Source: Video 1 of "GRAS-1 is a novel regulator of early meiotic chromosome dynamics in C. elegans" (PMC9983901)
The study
The authors remove or alter GRAS-1, a worm protein related to mammalian GRASP/Tamalin and CYTIP, and test what it does in meiotic prophase I, including chromosome pairing, synapsis and chromosome movement.

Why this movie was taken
It compares chromosome-end movement with and without GRAS-1, and with and without dynein heavy chain (DHC-1), a motor protein subunit. Live adult worms, paralysed with levamisole, express SUN-1::mRuby (shown in grey), a nuclear envelope protein whose bright aggregates mark chromosome ends. Nuclei are at the leptotene/zygotene stage of the germline. Four panels: top left, wild type on empty-vector bacteria (EV); top right, gras-1 null mutant on EV; bottom left, dhc-1(RNAi), a partial depletion; bottom right, dhc-1(RNAi) in gras-1. Coloured or dark dots and lines appear to be manual tracking marks; their colour code is not given. The methods state one image every 5 s for 1 min; no clock is printed. Scale bar 5 µm.

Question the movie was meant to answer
How do SUN-1 aggregates move in each of the four conditions, and does movement differ between them?

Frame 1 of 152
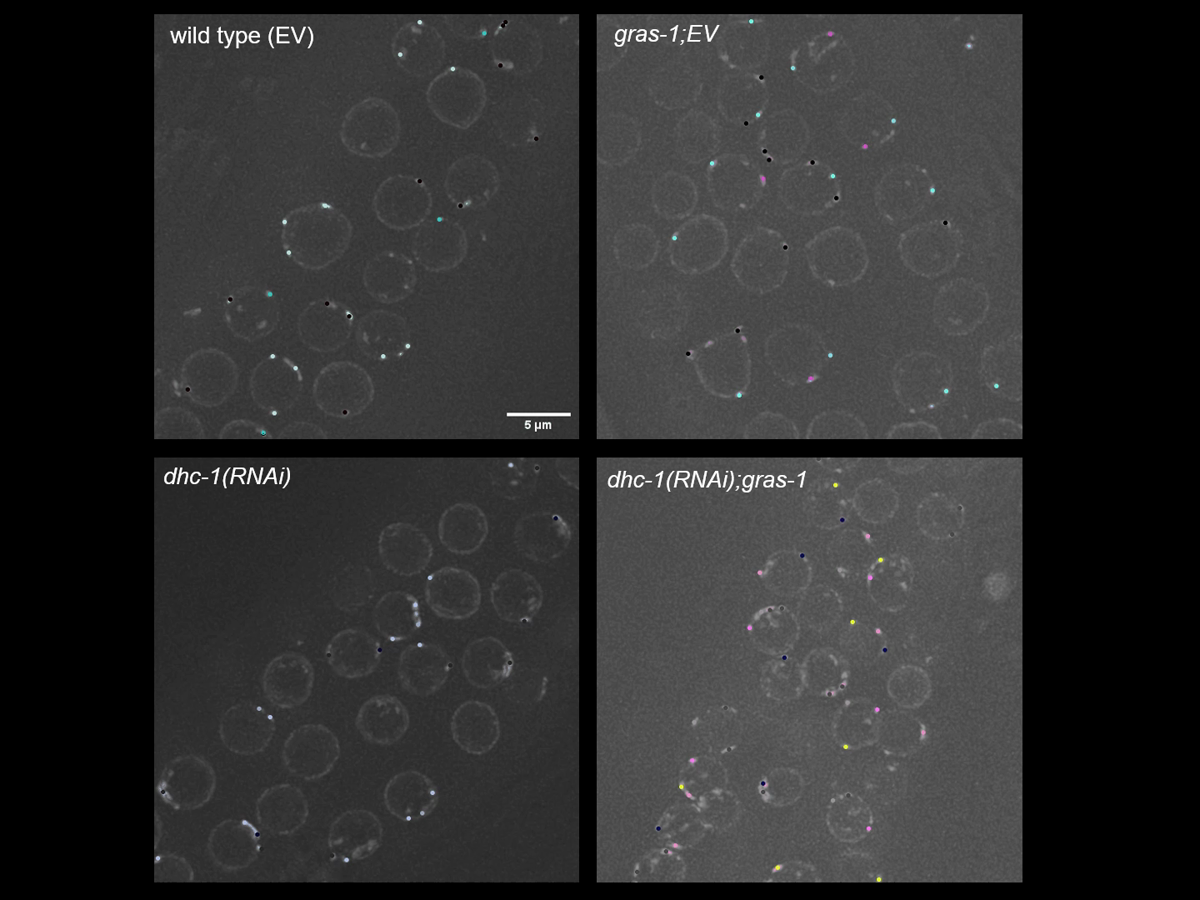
In these germline nuclei, meiotic chromosomes are coupled through the intact nuclear envelope to motors in the cytoplasm. SUN-1 spans the inner nuclear membrane and, as known from other work, binds the KASH protein ZYG-12 in the outer membrane, which recruits dynein on microtubules. At leptotene/zygotene, chromosome ends attach through their pairing centers and SUN-1 gathers there into aggregates. Dynein-driven motion carries these ends along the envelope, helping homologs meet and influencing when synapsis begins. The experiment asks whether losing GRAS-1 changes that motion, and whether any change still appears when dynein is partly depleted.

In all four conditions, SUN-1::mRuby outlines the nuclei as faint rings, and many carry bright patches at the rim, so aggregates form without GRAS-1 and after dhc-1(RNAi). Some patches are isolated; others lie in short rows, notably along one side of a dhc-1(RNAi) nucleus, perhaps several ends grouped together. Nuclei without obvious patches may hold them outside this focal plane or be at another stage. One gras-1 nucleus is angular, with aggregates near its corners, possibly reflecting pulling on the envelope. The added dots mark tracked positions, not extra protein. A single frame cannot show speed, so the conditions cannot yet be ranked.

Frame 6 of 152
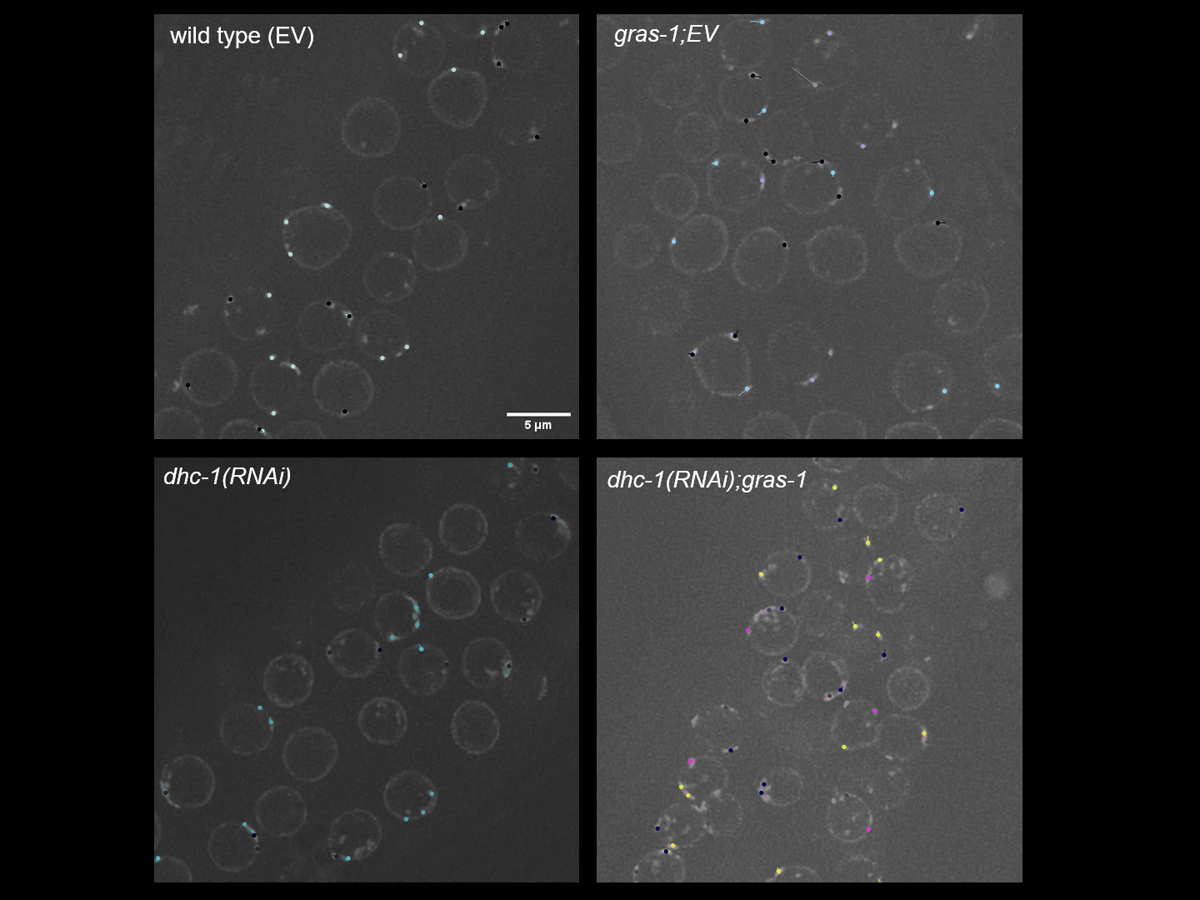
Chromosome ends have begun sliding along the nuclear envelope, and in this first interval the largest moves are in the gras-1 mutant. One SUN-1 aggregate there travels roughly 2 µm from one side of its nucleus to another part of the rim, provided the track links the same aggregate. Several others shift by about 0.5–0.8 µm, including the lower end of the angular nucleus, whose two upper ends move only about 0.4 µm. Wild-type aggregates mostly make smaller moves while the nuclei themselves stay in place, so the ends are being carried over the nuclear surface, probably by dynein pulling through SUN-1/ZYG-12.

After dhc-1(RNAi), most aggregates barely move, and the row along one nucleus keeps its arrangement, as expected if the motor is limiting. In dhc-1(RNAi);gras-1, displacements are also mostly small, and about 0.15 µm of them is tissue drift, hinting that the larger gras-1 moves need dynein. GRAS-1 may therefore normally restrain dynein-driven motion, but one short interval and a few tracked ends cannot establish this.

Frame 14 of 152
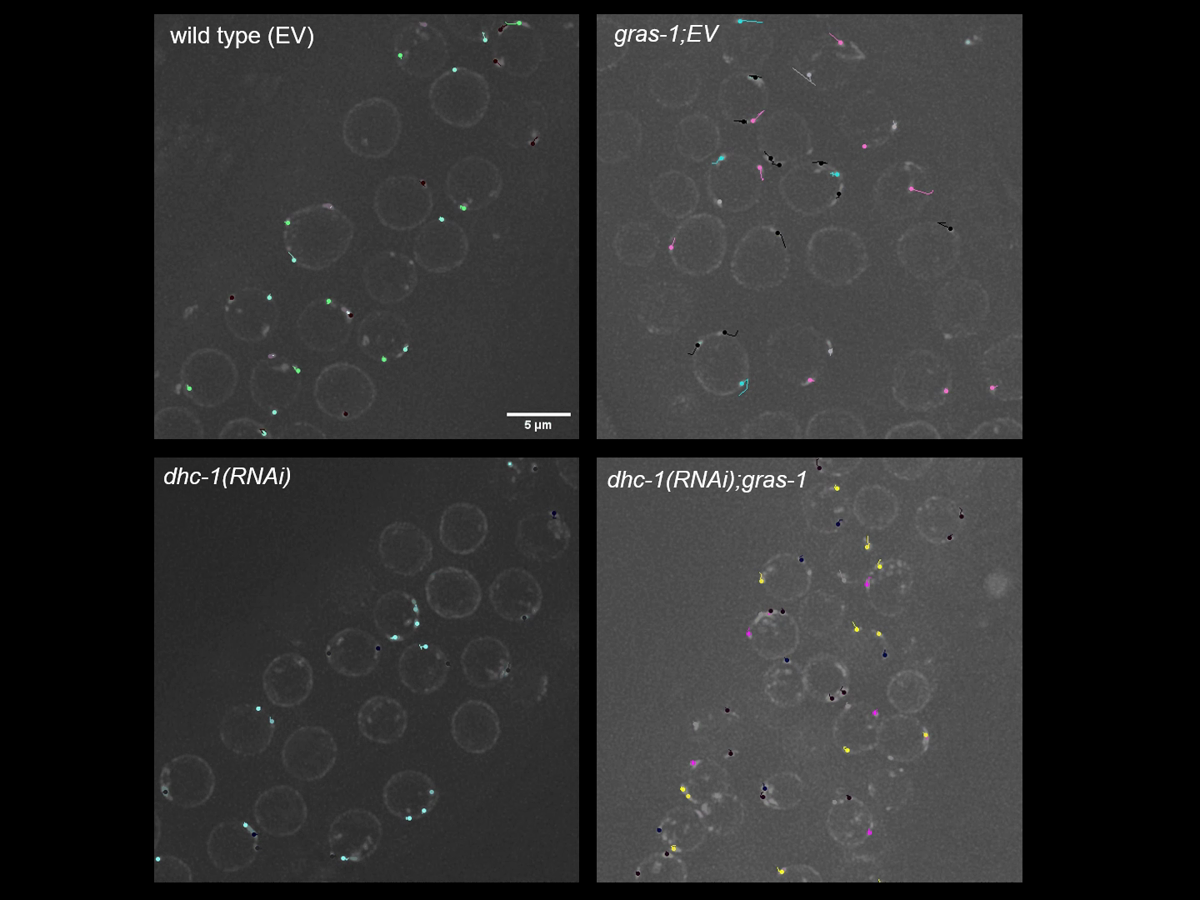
Without GRAS-1, chromosome ends keep making the longest excursions, and their paths include reversals as well as forward runs. In the angular gras-1 nucleus, the two upper SUN-1 aggregates slide toward each other, closing their gap from roughly 3.7 to 2.4 µm, while the lower one runs along the rim and doubles back. Opposite motions within one nucleus rule out simple rotation: each end is pulled separately, probably by dynein teams engaging and releasing different microtubules. The nucleus also looks rounder, as if pulling at its corners had eased, although a change in focal plane could contribute. In another nucleus, an aggregate moves about 1.7 µm inward from the outline, probably across the curved envelope.

Wild-type ends move too, one by about 1 µm, but most stay more local. After dhc-1(RNAi) they remain nearly fixed. In dhc-1(RNAi);gras-1 the moves are short, and some share a direction, suggesting slight tissue drift. This continues to support, without proving, that large gras-1 movements need dynein.

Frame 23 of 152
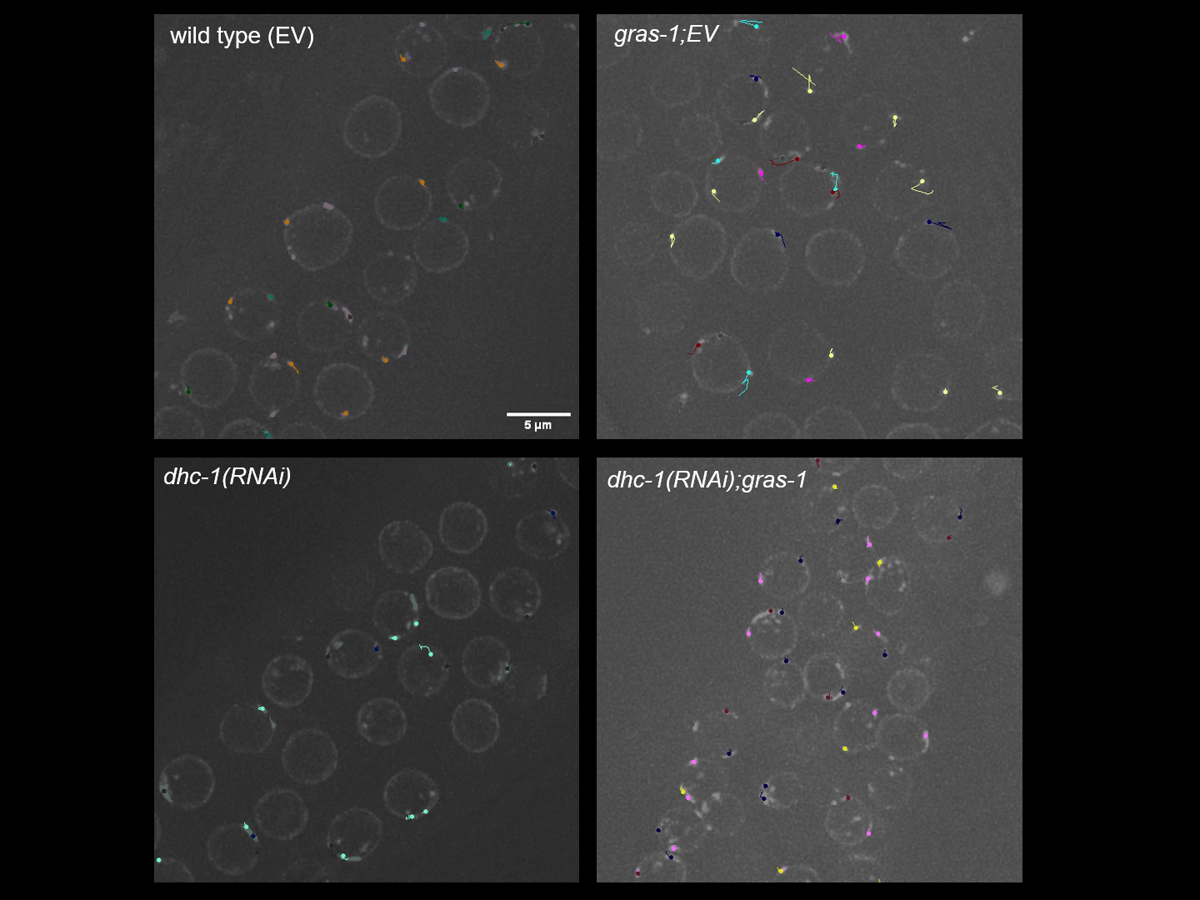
Without GRAS-1, chromosome ends move in bursts separated by pauses, and some runs now bring ends together. In a gras-1 nucleus with several SUN-1 aggregates, one slides about 1.2 µm along the rim to a neighbour that moves only about 0.5 µm, closing their gap from roughly 1.6 µm to near contact. In another nucleus, two ends already within 0.8 µm close to about 0.3 µm midway through the interval. A further end travels about 1.5 µm along the rim of the nucleus adjoining the first. Such encounters would let chromosomes test each other as partners, although SUN-1 cannot show whether these are homologs.

Elsewhere in gras-1, one end jumps about 1.7 µm and then stops, while the inward-moving end reverses toward the rim. In the formerly angular nucleus, the upper aggregates pause as the lower one keeps running, consistent with separate dynein teams engaging at each end.

Most wild-type ends stay local, with a few shifts of about 0.7–0.8 µm. One dhc-1(RNAi) end moves a similar distance, suggesting that the partial depletion leaves some motor activity. Ends in dhc-1(RNAi);gras-1 hardly move, again consistent with dynein powering the long gras-1 runs.

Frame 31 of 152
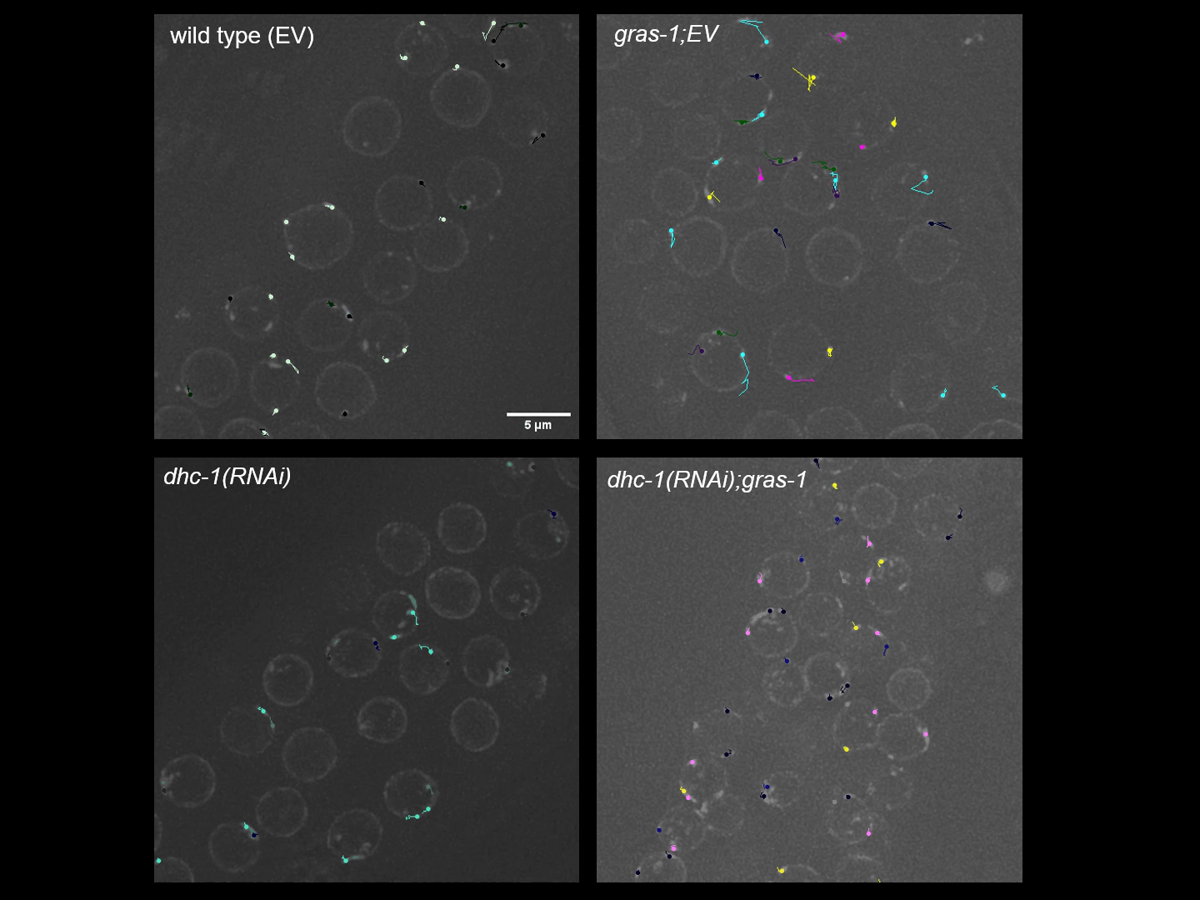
Without GRAS-1, chromosome-end encounters have now come apart. In the gras-1 nucleus where two SUN-1 aggregates had nearly touched, the incoming one backs off about 0.7 µm while its partner shifts slightly the other way, reopening the gap to roughly 1.2 µm. The other pair that had met separates too, to about 1.7 µm. Both contacts were therefore transient: probably opposing pulls parted ends that had not linked stably. That is not abnormal in itself, since in wild-type worms most SUN-1 coalescences last under a minute (PMC2991264), and SUN-1 cannot show whether these were homologs.

Other gras-1 ends again run and then stall. The lower end of the formerly angular nucleus advances about 1.5 µm along the rim, and an end in the adjacent nucleus that had barely moved covers about 1.6 µm. Both make most of that distance in the first of two steps and then slow, as expected if dynein engages intermittently.

Most wild-type ends remain local, but one nucleus at the field edge shows runs exceeding 1 µm, so long moves are not exclusive to gras-1. One dhc-1(RNAi) end shifts about 0.9 µm; dhc-1(RNAi);gras-1 ends stay within about 0.6 µm.

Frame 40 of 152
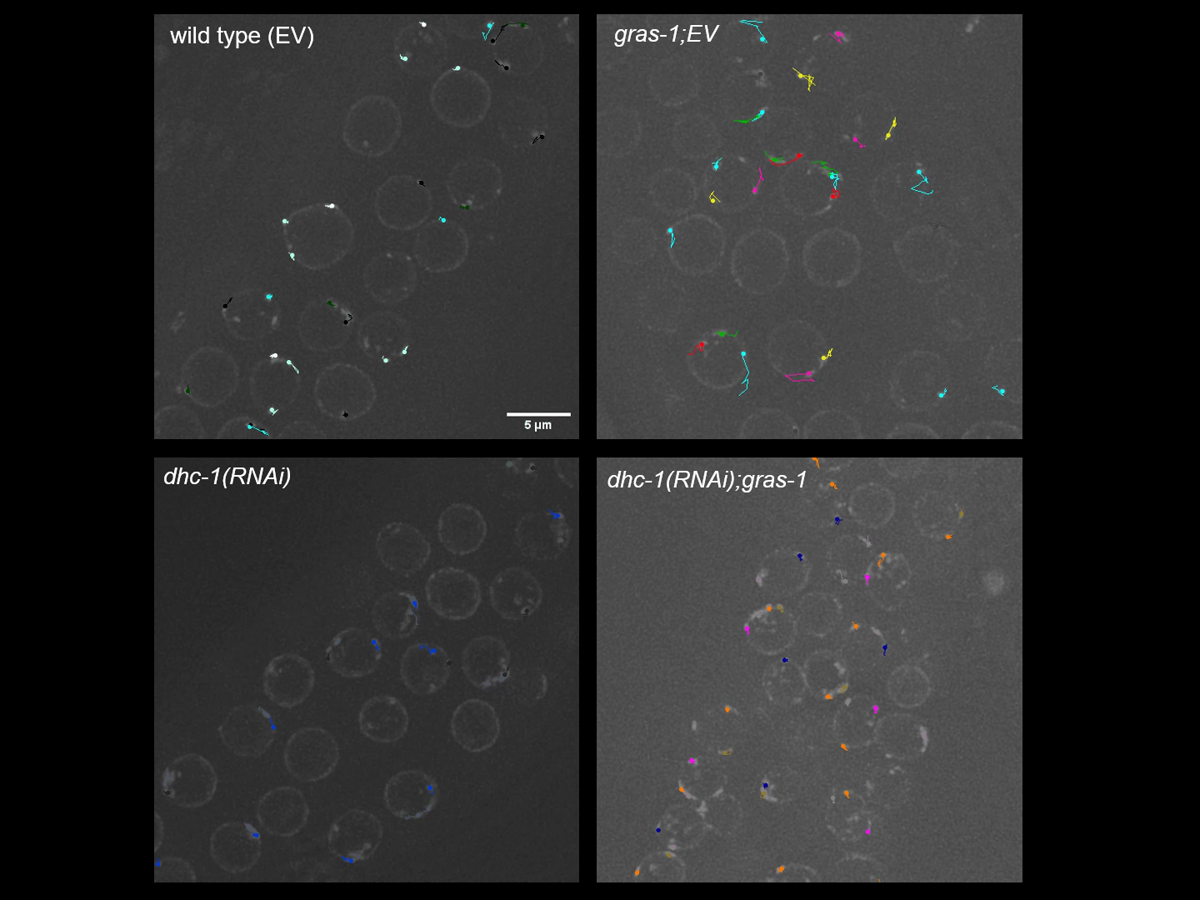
Chromosome ends without GRAS-1 are still switching between stalling and running, and one now reverses a long run. In the nucleus beside the formerly angular one, the SUN-1 aggregate that had just travelled about 1.6 µm pauses, then goes back a similar distance late in the interval. Another aggregate slides about 0.7 µm toward it, halving their gap to roughly 1.8 µm. Probably the first end was captured by a different microtubule or dynein team; elastic recoil of its chromosome could also pull it back. Partners also meet again: the pair that had parted to about 1.7 µm is back within 0.5 µm, and in the nucleus with several aggregates a third end reaches the earlier incoming one. Meanwhile, the lower end of the formerly angular nucleus stalls, while several other gras-1 ends shift about 1 µm.

Most wild-type ends stay local, although one in a nucleus cut by the field edge moves about 1.2 µm. Ends after dhc-1(RNAi) mostly stay put, and none that can be followed makes a long run. Most traceable dhc-1(RNAi);gras-1 ends barely move, still consistent with dynein powering the long excursions. Marks that vanish do not show that aggregates have dissolved.

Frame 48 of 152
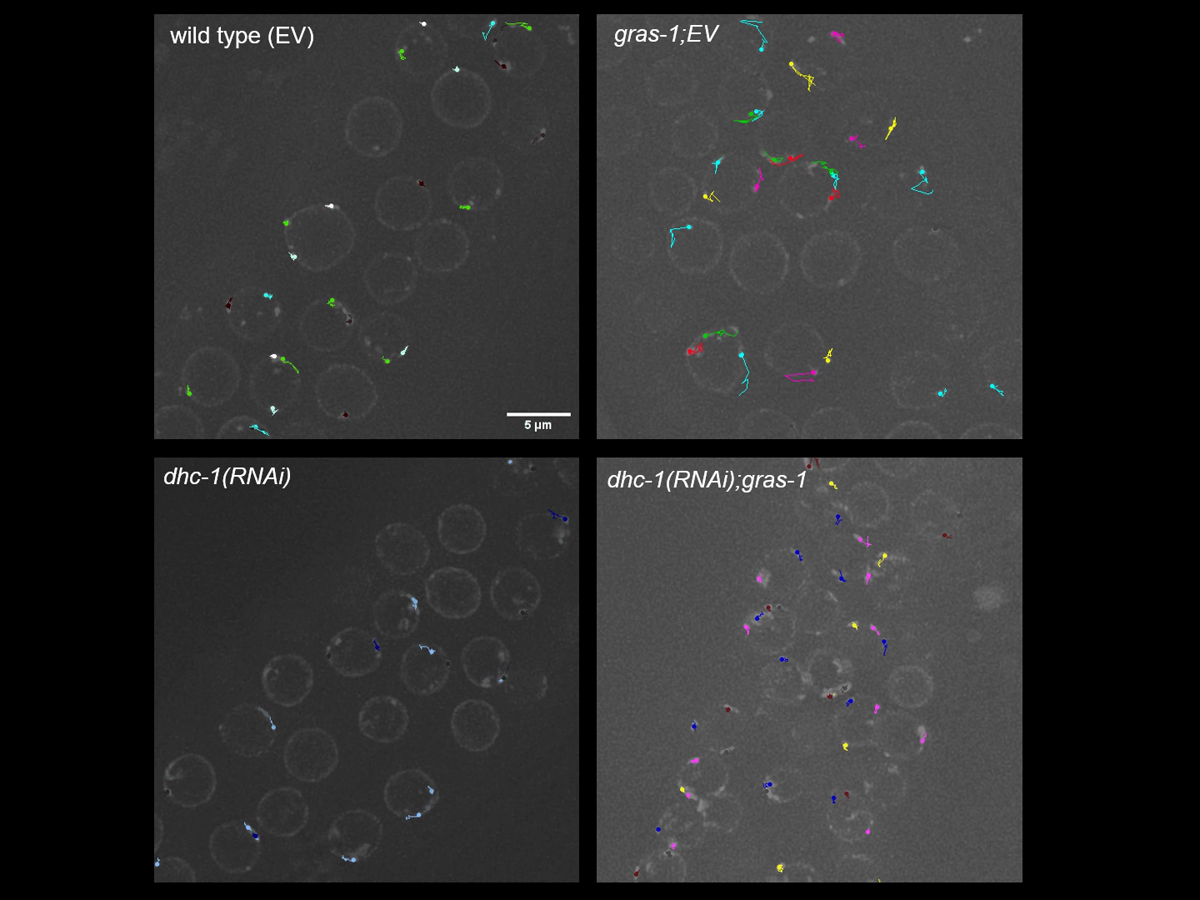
Without GRAS-1, two chromosome ends now travel the same way around one nucleus. In the formerly angular gras-1 nucleus, both upper SUN-1 aggregates move about 1.1–1.3 µm along the rim, keeping a gap near 1.8 µm, while the lower one hardly shifts. That stationary end argues against whole-nucleus rotation; probably the two ends are pulled along similarly oriented microtubules, or are mechanically coupled. Most of this displacement comes late in the interval, again fitting brief dynein engagement after a stall. In another gras-1 nucleus, an end leaves its former position and slides about 1.5 µm, apparently across the envelope. The pair in the neighbouring nucleus draws slightly closer, to about 1.4 µm, and the two pairs that had met in other nuclei stay about 0.5 µm apart or less.

Wild-type ends mostly stay within about 0.5 µm, yet one slides along its rim toward a neighbour, narrowing their gap from 1.3 to 0.75 µm, so ends approach each other with GRAS-1 too. One dhc-1(RNAi) end shifts about 0.7 µm, probably using residual motor, while others barely move. Traceable dhc-1(RNAi);gras-1 ends remain local, so long runs are still concentrated in gras-1 with normal dynein.

